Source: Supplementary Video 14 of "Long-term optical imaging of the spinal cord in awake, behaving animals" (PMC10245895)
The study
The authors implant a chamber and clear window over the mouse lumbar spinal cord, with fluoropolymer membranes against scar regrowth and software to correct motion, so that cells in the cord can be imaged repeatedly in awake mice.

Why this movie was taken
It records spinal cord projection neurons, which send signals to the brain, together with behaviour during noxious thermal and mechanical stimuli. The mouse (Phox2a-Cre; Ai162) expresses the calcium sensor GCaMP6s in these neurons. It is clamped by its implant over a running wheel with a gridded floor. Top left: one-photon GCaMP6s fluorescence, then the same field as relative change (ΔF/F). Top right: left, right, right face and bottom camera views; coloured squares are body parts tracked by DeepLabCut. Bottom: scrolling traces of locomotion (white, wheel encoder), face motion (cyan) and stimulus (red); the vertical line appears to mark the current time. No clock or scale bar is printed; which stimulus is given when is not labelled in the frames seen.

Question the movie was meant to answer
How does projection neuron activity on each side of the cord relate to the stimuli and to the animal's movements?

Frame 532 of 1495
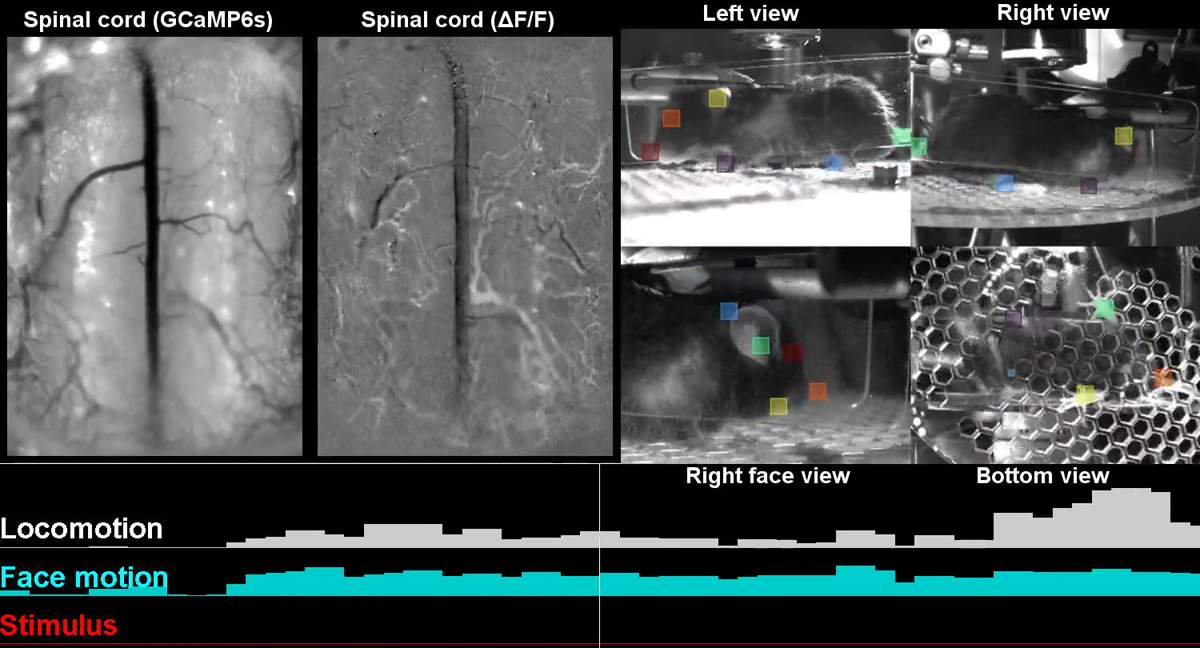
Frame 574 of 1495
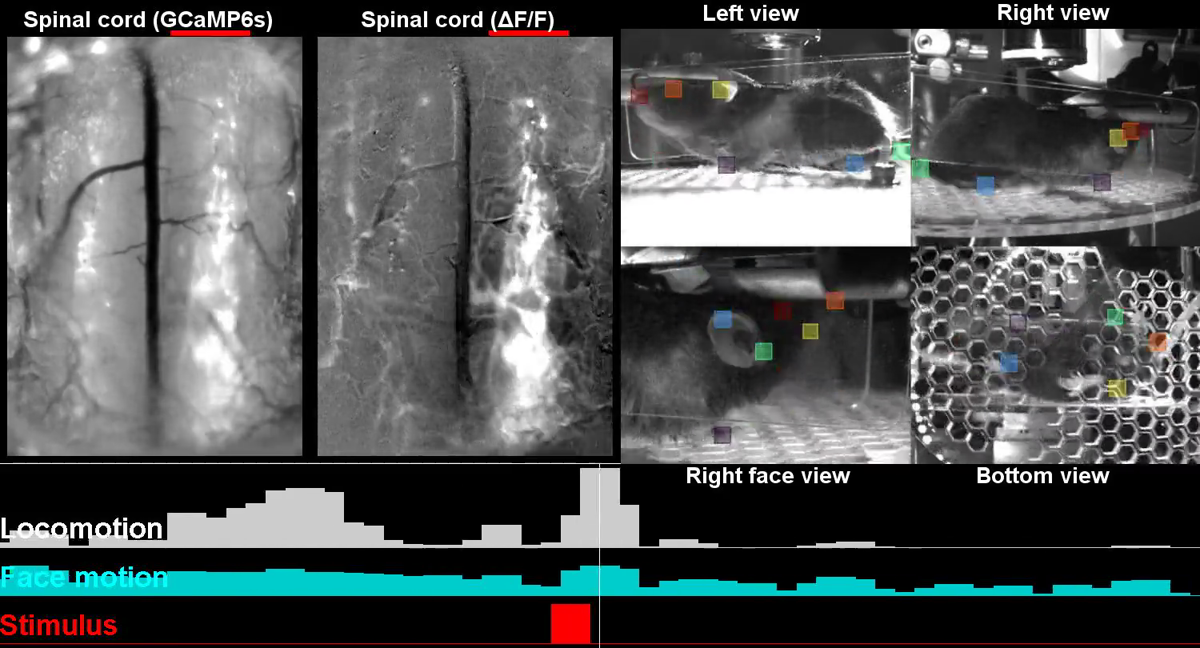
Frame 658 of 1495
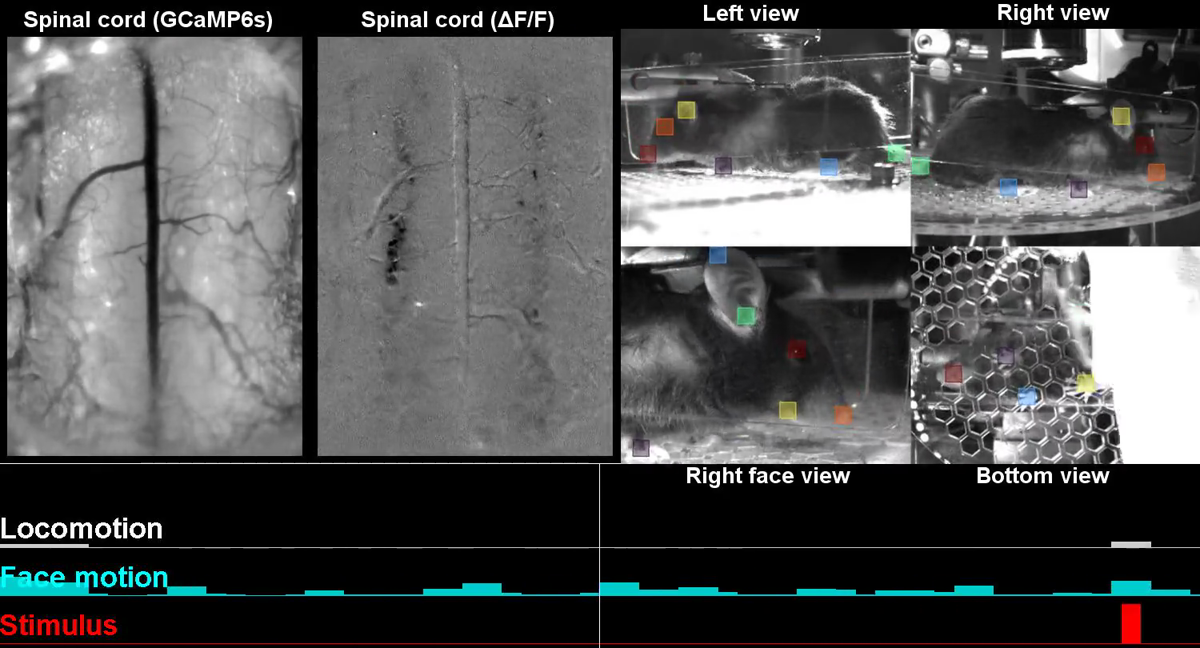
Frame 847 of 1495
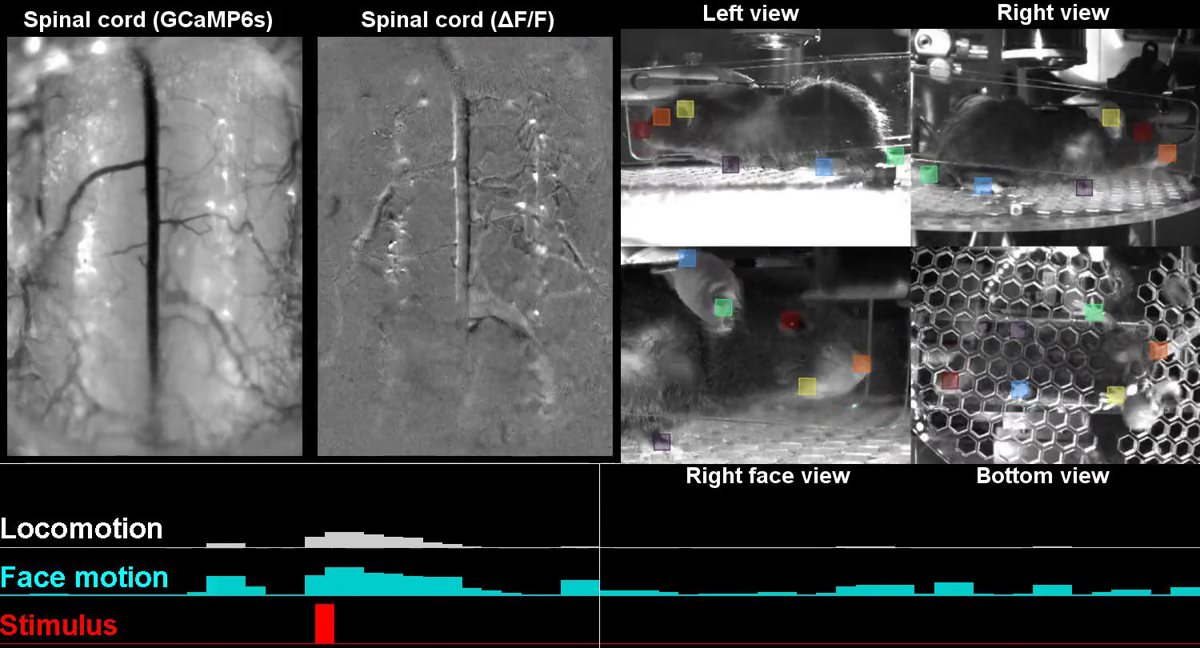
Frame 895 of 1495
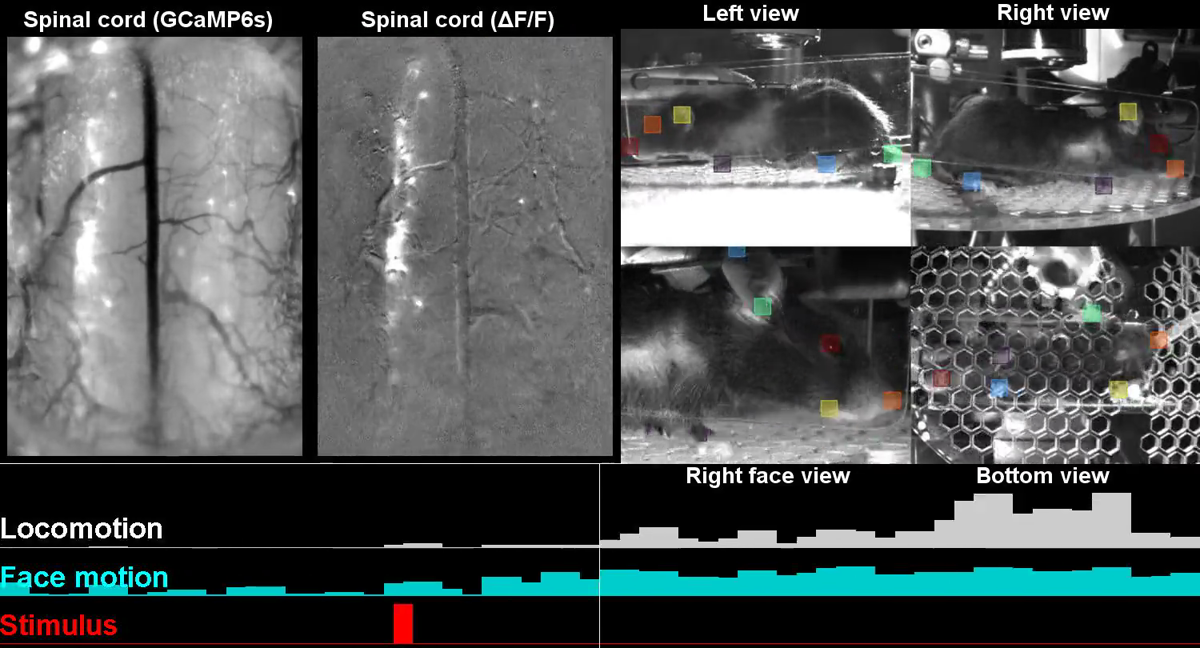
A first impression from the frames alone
The curved-vein row fires without a logged same-side stimulus when that hindlimb is stretched backward. Seen (notes): unlogged activation near 523 and 922, and late recruitment near 979 while the other side was stimulated, all with this hindlimb extended in a run. At 922 the row is clear in raw GCaMP6s and ΔF/F, and the opposite side shows mainly vessels. By 928 the row is quiet while stepping has continued. Inference: muscle, joint or loading input, or a paw sensitised by the preceding pulse, may reach this projection class. Both run-related events follow a strong same-side pulse (near 496 and 885), which favours sensitisation. A bright surface beneath the mouse at 922 leaves contact possible.

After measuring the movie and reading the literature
Spinal pain-pathway neurons fire during running, unstimulated
In one mouse, spinal neurons that report pain to the brain lit up during some running bouts with no stimulus marked, as the paper already reports; the hindlimb was stretched far back in the named events, but the frames are too sparse to show that stretch, or touch, is the cause.

What would settle this cannot be run: kept frames are about 1.5 s apart, slower than a stride, with no contact sensor and no unstimulated session. The speed control that could be run weakened the limb claim.

In this one mouse the left row of projection neurons does become active without a logged stimulus. Row minus neighbouring tissue reaches 6.8 MADs at 526 and 13.3 at 922, against 26.7 for left pinch and 21.6 for left cold; at 979, during a logged right pinch, it reaches 26.2. The 922 pattern resembles left-stimulus maps (r about 0.7) with negligible shift. So two of three named events are unlogged. The right side rises too at 922, and the row at 928 is lower, not silent.

These belong to 11 unlogged peaks. One, at 346, precedes any left stimulus and has almost no locomotion, so a prior same-side pulse is not required. Running is not sufficient: 21 of 46 running frames exceed threshold, and 544-553 is flat.

Is extension special? The row was higher in 9 extended frames than in 36 others (p=0.014), the right row unchanged. But extended frames were faster. With speed controlled the effect is marginal, and left minus right is not significant. Scoring was partly blind. Frames 517, 526 and 898 are exceptions.

Closer views show something the reader missed. In four frames from all three named episodes (523, 919, 925, 979) the left limb is draped over or behind a stationary fixture. Snagging would be an unlogged stimulus. That is inferred, and the count limits it: only 2 of 11 unlogged peaks have the posture in the preceding frame and none in the peak frame. My automated detector also fired on tail and haunch, so it cannot extend the count. The white sheet at 922 is a poor suspect: three of five sheet episodes leave the row flat, though two coincide with activity, and all five follow water.

The central fact is in the paper, which states that these neurons fire during motion with or without a stimulus. Fig. 5g bar #3 marks the burst near 523, and the rasters show the run after left cold. Extended Data Fig. 10e shows cord activity with locomotion before any stimulus. The nearest other work found raised dorsal horn firing in locomotion (PMC4853475), while Tac1 neurons did not answer running (PMC10030868).

What is left as new is a weak, speed-confounded association with posture in one session, with cause untested. It deserves a check in the full-rate data, and a caution that a paw can reach the apparatus during runs.

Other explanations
1. Muscle, joint or loading input from backward extension. For: Lc higher in 9 extended frames than 36 others, p=0.014, Rc p=0.68. Against: faster frames; marginal after speed control; left minus right p 0.18-0.39. About 20%.
2. Sensitisation by the preceding same-side pulse. For: L/R maxima 6.8/3.8 after left pinch, 13.3/4.8 after left cold, 5.9/7.4 after right pinch; 3 of 3 runs, but the two sides are not on a common scale. Against: after right pinch 433 the difference is small (3.6/5.1); 346 precedes any left stimulus; in Extended Data Fig. 10e run-linked firing precedes all stimuli. As a requirement under 10%; as a modulator about 25%.
3. White sheet at 922 is an unlogged touch. Against: 3 of 5 sheet episodes (658-661, 859, 1120) leave the row flat; at 922 the rise began at 919, before the sheet. For: 2 of 5 (403, 922) coincide with activity; at 403 the rise and the sheet's edge both appear at 400, with an object near the forepaws. All 5 follow a water stimulus as the latest one (chance about 0.008), suggesting clearing of the camera cover (inference). About 10% for 922; handling is quite possible at 403.
4. Motion, focus or vessel artefact. Against: pattern match and shift at most 0.2 px for 922 and 523. For: vessel contrast changes in runs; 559 pattern r only 0.26-0.37. About 5% for 922, higher for weak peaks.
5. Descending, arousal or commissural drive. For: right row also rises in runs, face motion is high. About 25%, may coexist. Untested.

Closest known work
Nearest: PMC10245895 (opened), the source itself. Same: unstimulated, motion-related SCPN activity, and the 523 event marked as bar #3. Left as new: only the weak association with same-side hindlimb extension (9 vs 36 frames) and the limb-over-fixture observation (4 frames, 3 episodes).
PMC4853475 (opened): locomotion raised dorsal horn neuron firing from 0.52 to 1.10 Hz (28 cells, 4 mice). Same: movement raises activity without a stimulus. Differs: not identified projection neurons, no limb posture.
PMC10030868 (opened): Tac1 neurons answer noxious pinch but not running. Differs: other population, contrary result for running.
PMC3897975 (abstract only): putative low-threshold route to lamina I projection neurons. A route, not a test.
PMC8429737 (abstract only): lamina I Phox2a-Cre cells are anterolateral projection neurons; anatomy only.

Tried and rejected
Misregistration or repeated frames for 522-type events: rejected. Running alone as sufficient: rejected (544-553). Same-side pulse as a requirement: rejected by 346 and Extended Data Fig. 10e. White sheet as trigger at 922: not supported. Fixture contact as a general account: not supported, 2 of 11 peaks. The template detector for the limb on the fixture was not specific: it also scored tail and haunch in still frames (Lc near 0), and its result for running frames changed with threshold (0.2: p=0.87; 0.3: p=0.014; 0.4: p=0.001), so I use only frames confirmed by eye. Lag analysis gave a broad peak with no useful direction. Tracker squares as an extension measure were dropped because the tracker loses the paw when extended.

